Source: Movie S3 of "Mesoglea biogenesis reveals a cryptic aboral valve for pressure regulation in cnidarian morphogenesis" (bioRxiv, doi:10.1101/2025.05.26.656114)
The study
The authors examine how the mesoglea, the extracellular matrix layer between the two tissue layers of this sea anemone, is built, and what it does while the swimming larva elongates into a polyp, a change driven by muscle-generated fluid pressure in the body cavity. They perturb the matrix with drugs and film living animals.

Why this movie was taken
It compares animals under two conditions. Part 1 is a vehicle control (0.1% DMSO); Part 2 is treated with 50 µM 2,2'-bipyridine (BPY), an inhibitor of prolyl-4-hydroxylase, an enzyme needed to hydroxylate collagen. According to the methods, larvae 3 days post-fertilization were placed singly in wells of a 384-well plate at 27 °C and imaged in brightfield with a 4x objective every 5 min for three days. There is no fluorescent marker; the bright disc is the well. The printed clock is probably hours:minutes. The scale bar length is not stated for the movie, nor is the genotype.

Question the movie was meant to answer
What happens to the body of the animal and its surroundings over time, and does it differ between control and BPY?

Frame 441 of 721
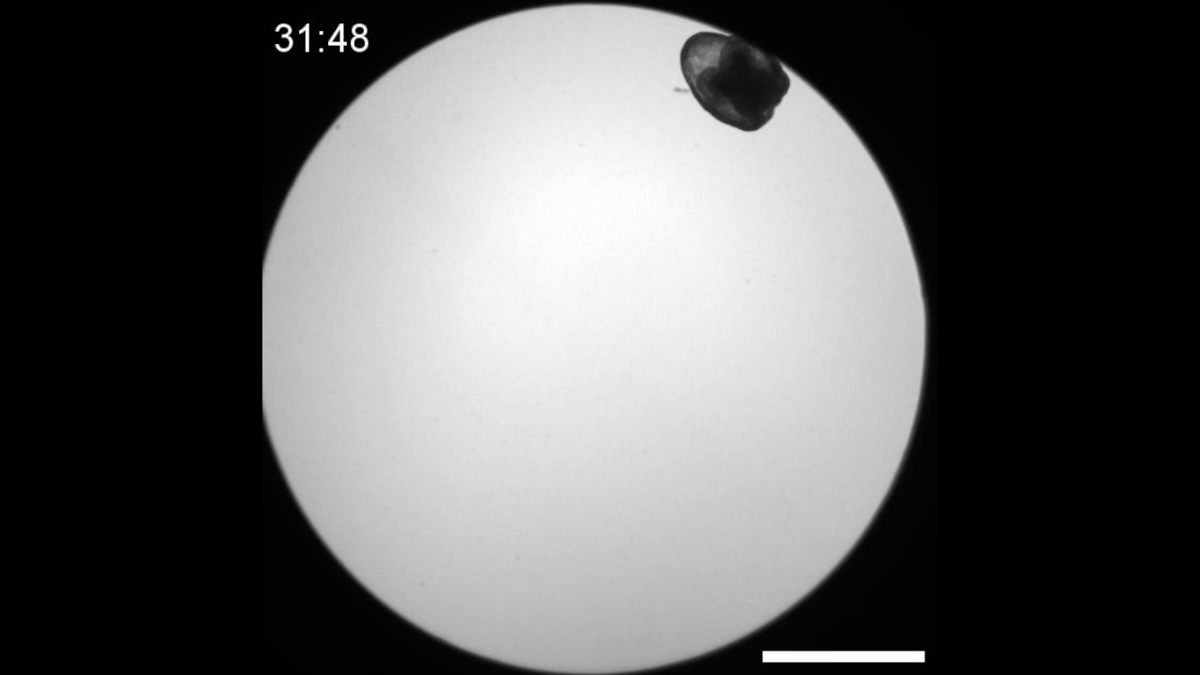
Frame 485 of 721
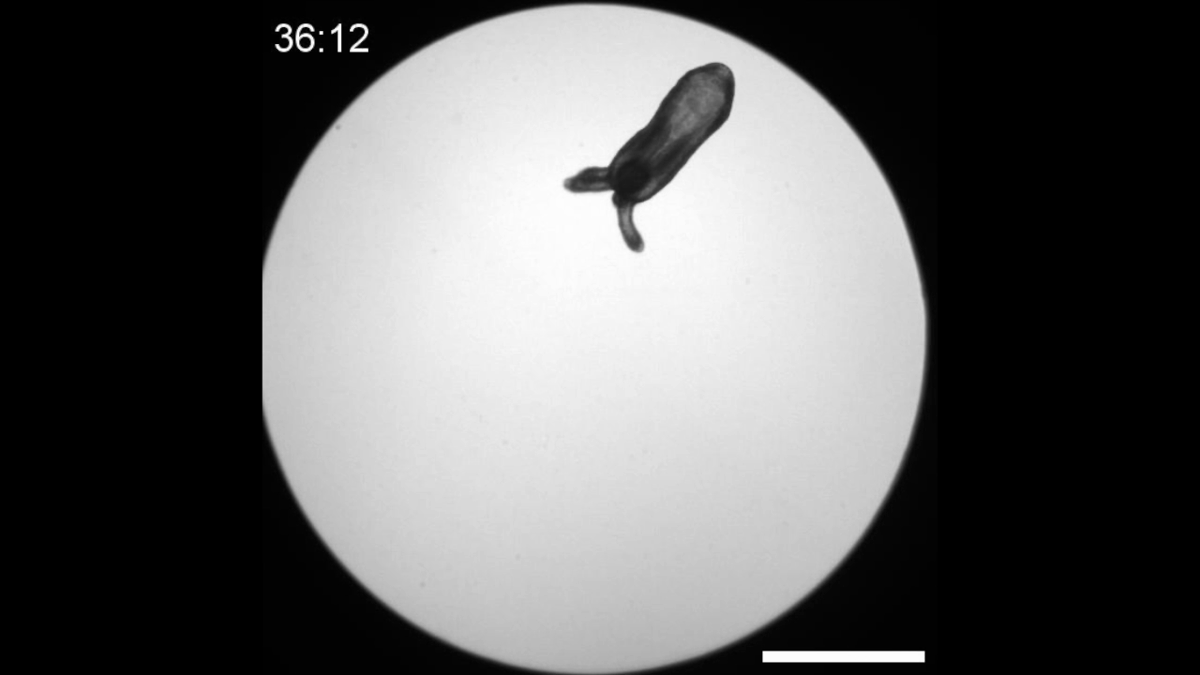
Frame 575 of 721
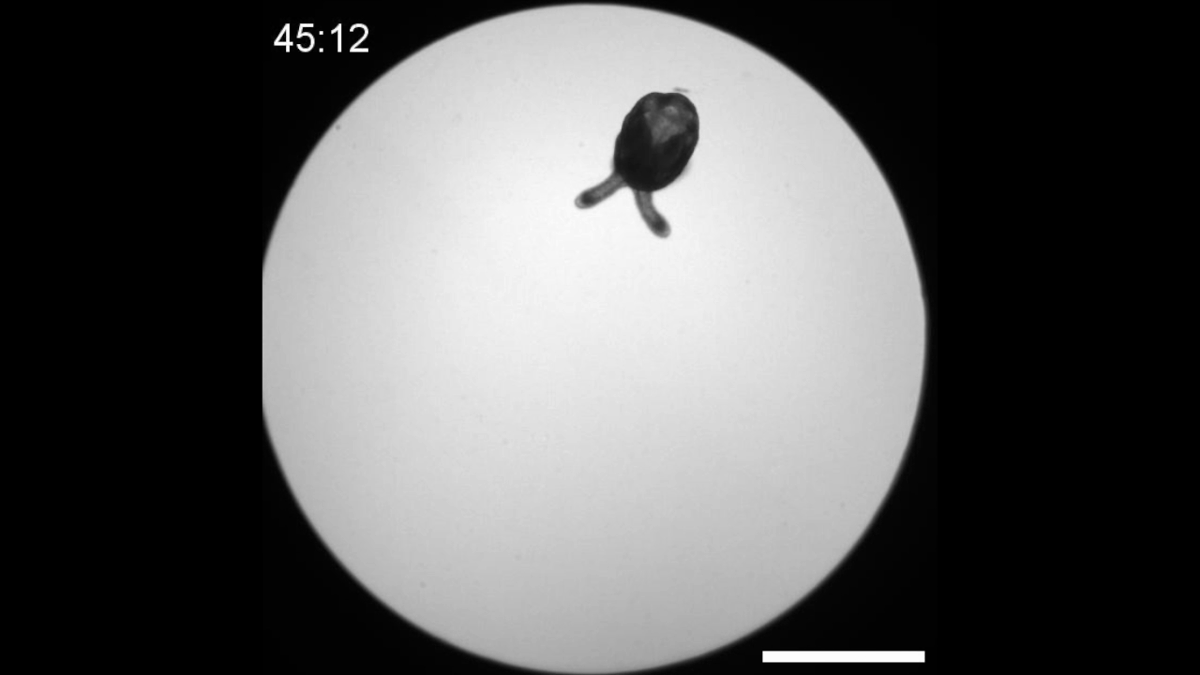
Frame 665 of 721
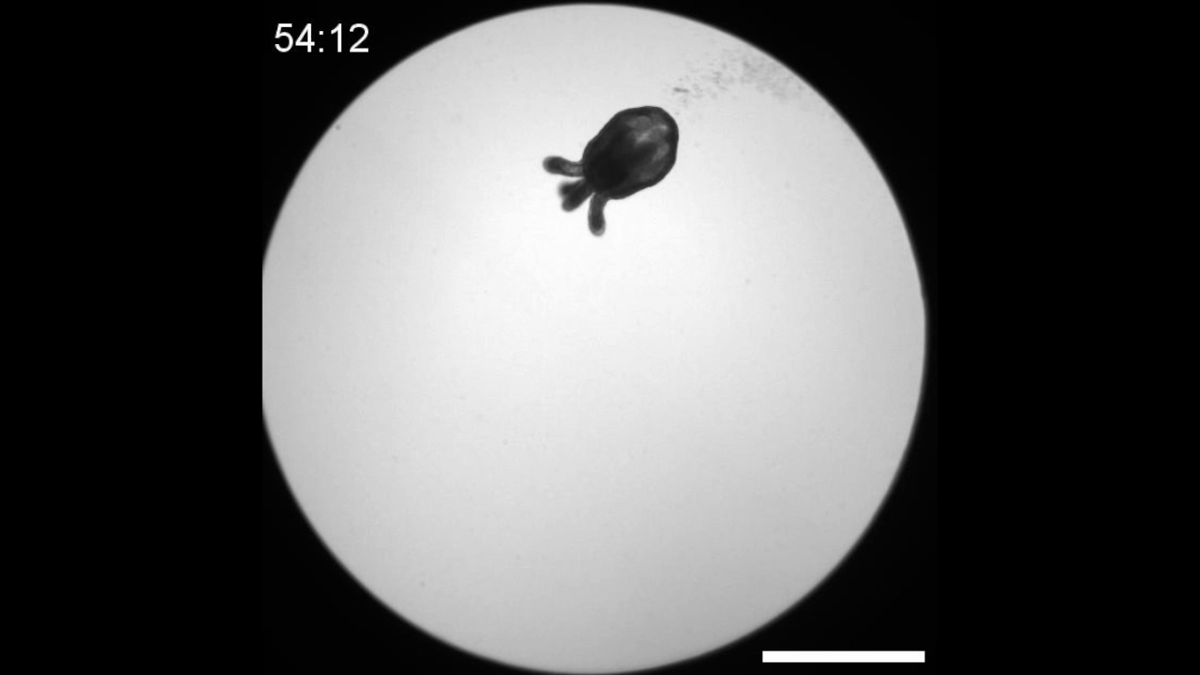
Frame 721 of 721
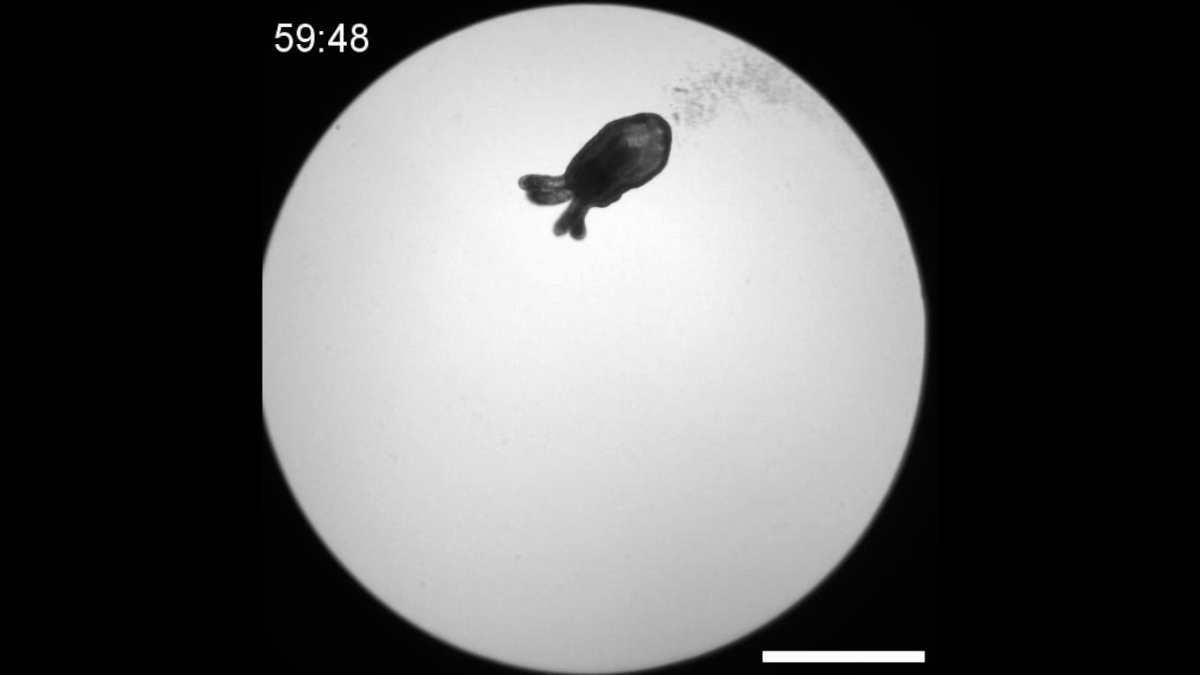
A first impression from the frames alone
Repeated fill-and-release cycles at the foot, about 4 to 5 hours apart. Granule clouds appear within one clock step at 48:12, 52:24 and 57:12, with a smaller addition near 59:36. Outline or girth falls in the same step each time, and the body re-enlarges between the main events. The foot looks closed between events. The title card announces aboral leakage, but not that it recurs with refilling. An outlet that opens at a threshold of filling, or a breach that reseals and fails again, would both fit. Three main events in one animal do not establish a period, and the last gap before 59:36 is shorter.

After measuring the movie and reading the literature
Drug-treated polyp leaks repeatedly from its foot
In one sea anemone polyp treated with a collagen-processing inhibitor, debris was released just beyond the foot in three abrupt bursts; the body's outline shrank with two of the three and re-enlarged after those two, which fits the authors' rupture-and-healing valve but was seen in one animal only.

A Nematostella polyp is a fluid-filled bag. The source paper argues that its foot carries a hidden safety valve that ruptures under pressure and heals, and that BPY, which weakens collagen, makes it leak early. Does one BPY-treated animal empty, refill and empty again?

What cannot be tested comes first. The movie shows no hole and no pressure, volume is not measured, and the only other BPY animal I viewed did not show repeated bursts. Everything below concerns one animal.

The bursts are real. Debris beyond the foot rises in steps at 48:12, 52:24 and 57:12, with a smaller addition at 59:24-59:36, and is flat between, while a background patch stays unchanged. It begins at the foot, opposite the tentacles. Brightness resets fall at other times.

The body follows only partly. Area falls about 21% over two images at the first burst and 24% in one image at the second, then climbs for hours. At the third it does not fall (+1.7%); the animal lengthens and narrows. Girth falls at all three. Sliding the three-burst pattern along the trace, the true alignment shows the largest mean loss of area and width of 31, but the first two bursts drive this. No filling precedes the first burst.

The best reading is that an outlet at the foot opens, closes and reopens. Closing is inferred from re-enlargement and the absence of new debris; a slowly leaking wound remains possible. Outline size alone does not set the trigger: pre-burst area grows from burst to burst (7133, 7715, 8257 px), and larger sizes were held without release. Contractions at 31:48 and 46:48 gave no cloud, so contraction alone is not enough. A knobbly foot before bursts looked promising by eye but ranks as ordinary when measured. No period can be claimed from two main gaps, and their length is uncertain: the clock steps by 12 min, Methods say 5.

Elsewhere, the S3 control shows one visible release. The Movie S2 BPY animal shrinks abruptly without an obvious cloud; most nearby specks were there from the start, though low resolution limits this negative.

The paper owns the central idea: 'cycles of epithelial disruption and repair', drawn as a loop in Fig. 4E. Fig. 3 plots only leakage onset. Burst number, intervals and refilling were not found in what I read, including passages of the published version; supplementary images could not be opened. Repeated inflation and rupture is well described in regenerating Hydra. What remains is a modest time record in one animal, worth extending by counting bursts and pre-burst volume in the authors' existing recordings.

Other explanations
1. Muscle contraction triggers release and accounts for part of the shrinkage (0.35 as a substantial contributor; compatible with the above). For: girth falls at 3 of 3 bursts; the third is a lengthening and narrowing without area loss; the control burst accompanies a whole-body contraction. Against as sufficient cause: contractions at 31:48 and 46:48 gave no cloud. My impression by eye of a knobbly foot just before bursts did not survive testing: irregularity of the aboral half ranks 16, 47 and 24 of 85 in the preceding images.
2. Debris from the mouth, or settled debris stirred up (0.05). Against: tentacled end faces away; new material starts at the foot.
3. Tilt explains the area change (0.1 for the first two bursts; about 0.5 for the small changes at 57:12 and 59:24). Against for the first two: length and width fall together and recover over hours. Volume was not measured, so tilt is not excluded.
4. A permanently leaking wound with intermittent debris (0.2). Against: the body re-enlarges; but clear-fluid leakage is invisible.
5. Splice, focus or illumination artefact (0.02).

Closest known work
Nearest: PMC13089338 (opened by search terms and one long passage), the published version. Same valve, same rupture-and-repair cycle model; adds adult inflation and feeding tests. Left as new: only the timing and body-size record of three bursts in one BPY animal; the passages returned give no such record, but I did not read it whole or see its figures.
PMC8664257 (opened by search terms): regenerating Hydra spheroids inflate osmotically, rupture at a critical stretch, deflate and repeat. Same inflate-rupture-reseal logic, quantified; differs in animal, tissue fragment and driver.
PMC11925399 (opened by search terms): recurrent Hydra ruptures at actin foci, mainly the future head. Differs in site and species.

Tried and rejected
Fixed outline-size threshold: not supported. Fixed period: untestable; clock conflicts with Methods. Same-step area loss at 57:12: not found (+1.7%). Filling before the first main burst: not found. Knobbly foot as a warning sign: rejected by measurement, ranks 16, 47, 24 of 85. Random-time resampling ignored time structure and looked too strong (p 0.003-0.008); replaced by shifting the pattern, about p = 0.03, resting on the first two bursts. Brightness resets as cause: times differ. Repeats in the S2 BPY animal: apparent cloud was there from the start. Raw speck counts in S2 and in the S3 control were too noisy. First segmentation run returned nothing and was redone. Supplement images: not viewable.

